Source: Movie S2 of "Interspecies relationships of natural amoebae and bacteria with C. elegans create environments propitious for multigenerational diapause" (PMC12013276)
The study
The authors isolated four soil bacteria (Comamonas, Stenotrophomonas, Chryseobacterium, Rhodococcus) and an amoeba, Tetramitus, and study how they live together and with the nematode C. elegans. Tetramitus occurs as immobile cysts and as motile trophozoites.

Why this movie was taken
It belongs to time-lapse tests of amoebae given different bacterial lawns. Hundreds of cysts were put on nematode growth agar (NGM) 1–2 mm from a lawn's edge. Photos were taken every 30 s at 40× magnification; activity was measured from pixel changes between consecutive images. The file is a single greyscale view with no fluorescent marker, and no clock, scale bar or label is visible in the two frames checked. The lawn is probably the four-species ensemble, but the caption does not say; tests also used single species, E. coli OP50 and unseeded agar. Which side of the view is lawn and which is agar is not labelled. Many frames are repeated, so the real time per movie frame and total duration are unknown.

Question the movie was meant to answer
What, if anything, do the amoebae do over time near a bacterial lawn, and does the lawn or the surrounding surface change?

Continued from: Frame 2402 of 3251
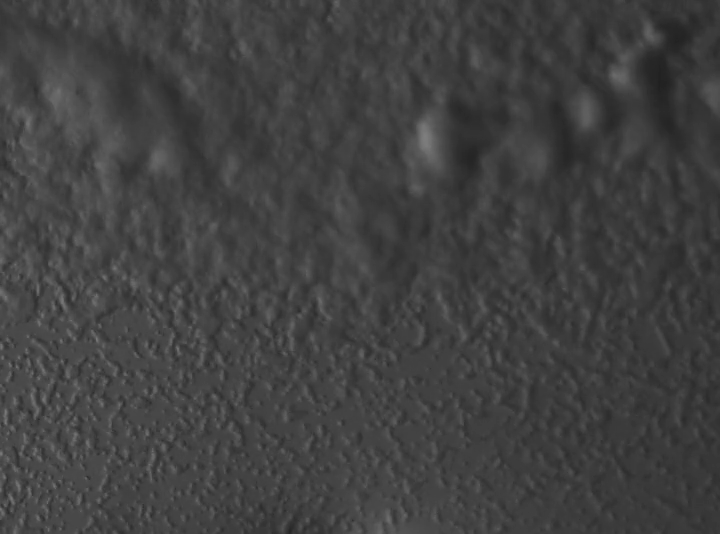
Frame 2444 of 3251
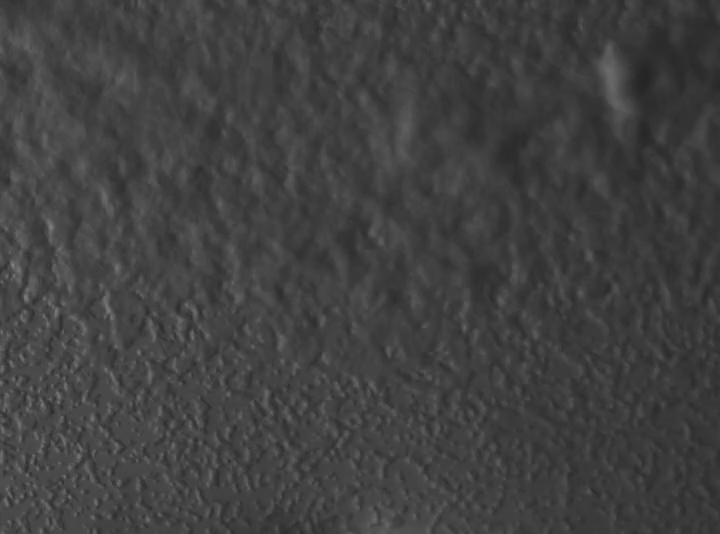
The amoebae are probably levelling much of the heaped layer while its remaining strain gathers in one ridge on the flank opposite the old crease. Two small mounds there draw together and, by mid-interval, form a single elongated, steep-sided ridge. This supports the merging left unresolved earlier, though one could have collapsed as the other grew. The ridge then narrows but persists. Its larger neighbour first tightens into a compact mound, then breaks up and fades to a faint streak. The crease-side swelling dissolves more gradually. A soft sheet of cells and matrix would relax like this as material flows sideways, though fluid movement could contribute.

The thick layer's soft, coarse texture now reaches farther outward along the central rim, covering a nearly empty patch of agar, so some heaped material and cells have probably spread into the fringe; defocus may exaggerate this. Farther out, cells and short files keep rearranging without a clear rise in number, and there is still no sign of widespread encystment.

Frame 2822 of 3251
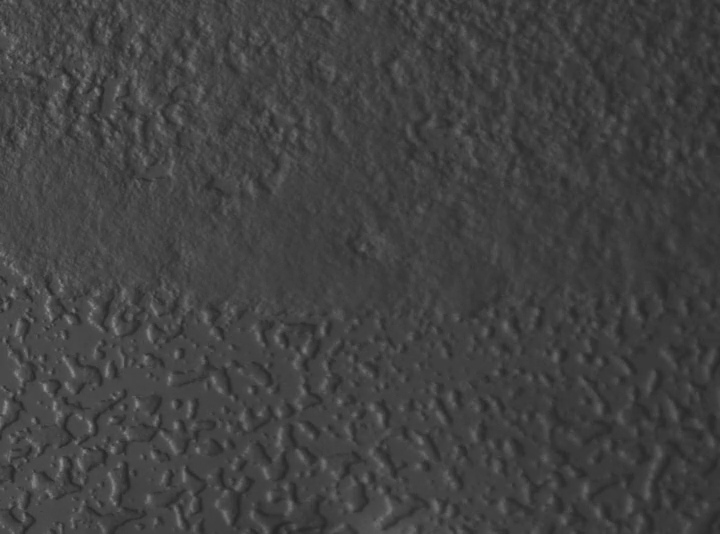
The amoebae have probably passed from churning a thick layer to clumping and then nearly stopping. The last ridge curls briefly into a ring and flattens early. The crowd stays fully motile until about mid-interval, its texture being replaced almost completely between closely spaced images. Movement then dies away as a wave: features begin to hold still first on the agar of the crease side, then in the lawn behind it, and last on the opposite flank, on both sides of the edge. By the end most structures keep their places.

The mesh on the agar coarsens in the same direction. Individual bodies give way to larger clumps and branching chains with bare agar between them, so the cells have regrouped more than multiplied. Behind the rim, a smooth, fine-grained band spreads late, bounded by a sharp edge and by coarse clusters deeper in. It may be flattened matrix left after cells moved out, or a packed layer of settled cells.

Starvation could stop and gather the cells, with encystment beginning. A drying surface film moving in from the crease side is also plausible, since it would halt cells in order across lawn and agar alike. The earlier arguments against widespread encystment no longer hold, though no cyst wall is resolved.

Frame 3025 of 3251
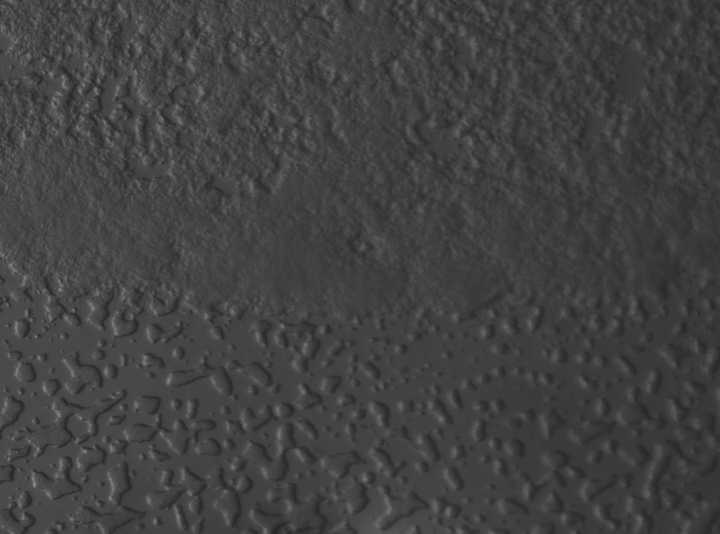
The amoebae have almost entirely stopped, and many may be settling into cysts. Most clumps and chains keep their places from the start. Only the opposite flank still shows substantial rearrangement early on, as small bodies there draw into compact clumps; it then freezes too. Afterwards clumps mainly change outline, with smoother edges, flatter tops and a fine grain inside. Starvation triggers encystment in another free-living amoeba, Acanthamoeba (PMC11945136), but neither cyst walls nor separate rounded cells are resolved here. The smooth outlines also fit surface tension drawing a thin wet film around stationary cells, which could pull them together without crawling. Small bacterial colonies carried outward by amoebae could look similar, though the clumps show no clear growth.

Deep in the lawn, the coarse clusters also hold still while the small smooth gaps among them become clearer and slightly larger, probably exposing agar or flattened matrix. The smooth band behind the rim sharpens toward the opposite flank early, then no longer advances. Similar arrest on both sides of the edge suggests a cause shared by the whole surface, such as food running out or drying, and the continual rearrangement that earlier argued against widespread encystment has ended.

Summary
Tetramitus trophozoites are bacterial predators that crawl and engulf prey; without food, such amoebae can return to dormant, walled cysts. Real times are unknown because many frames are repeated. At frame 1 the lawn is banded and largely intact, with lumpy clusters already churning in its rim. By frame 379, probable trophozoites have crept along the lawn's edge and broken inward in lobed groups. They advance on two fronts by frame 757, while specks begin scattering onto the agar, and overrun all visible lawn by frame 1030. The population then reworks the lawn from within (1324–1646) and spills outward, building a crowded fringe by frame 2227. Division probably contributes but is not resolved. From about 2255 to 2444, the thick layer repeatedly heaps, folds and relaxes, probably as cells and loosened matrix shift, then flattens. Movement stays vigorous until about frame 2600, then dies away from the crease side to the opposite flank by about 2870, as cells on the agar gather into clumps. At 3025 nearly everything holds still, with smooth outlines and bare gaps. Starvation, encystment and surface drying are all possible.

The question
The movie answers this partly. The amoebae probably enter the lawn, feed through it, multiply and spread onto the agar, then almost entirely stop moving. The lawn clearly changes: it loses its banding (frames 379–1030), then its thick rim, and finally flattens and opens gaps (by 2822). The agar also changes, from nearly bare (frame 1) through scattered specks (about 100 counted near frame 1000, 140 by 1646) to a dense mesh (about 600 at 2381) and stationary clumps (3025). Excystment and the first crossing to the lawn are not seen, nor are engulfment, division or cyst walls. Without an amoeba-free lawn for comparison, bacterial growth, swarming or drying cannot be fully excluded as contributors.

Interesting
First, invasion begins as lobed, multicellular fronts, seeded partly by cells creeping along the lawn's edge, and the lobes disappear when the fronts meet (1–1030). Crowded trophozoites may pile up against fresh prey. I am moderately confident; labelled amoebae and bacteria would show whether lobes track uneaten food.

Second, the layer piles into temporary heaps and ridges, with real furrows between some of them, then flattens (2255–2822). Moving cells may strain a cohesive bed of bacteria and matrix. The heaping is clear, its cause uncertain. Inhibiting actin, changing humidity or digesting matrix, with controls for toxicity, would separate cell forces from fluid movement.

Third, movement stops as a wave (about 2600–2870), beginning on the agar of the crease side and ending on the opposite flank, in lawn and agar alike, while the mesh coarsens into smooth-edged clumps beside a fine-grained band. This could be starvation-linked aggregation and encystment, or a drying film gathering and halting cells. My confidence in either is low. Cyst-wall staining, adding bacteria late and controlling humidity would test them.

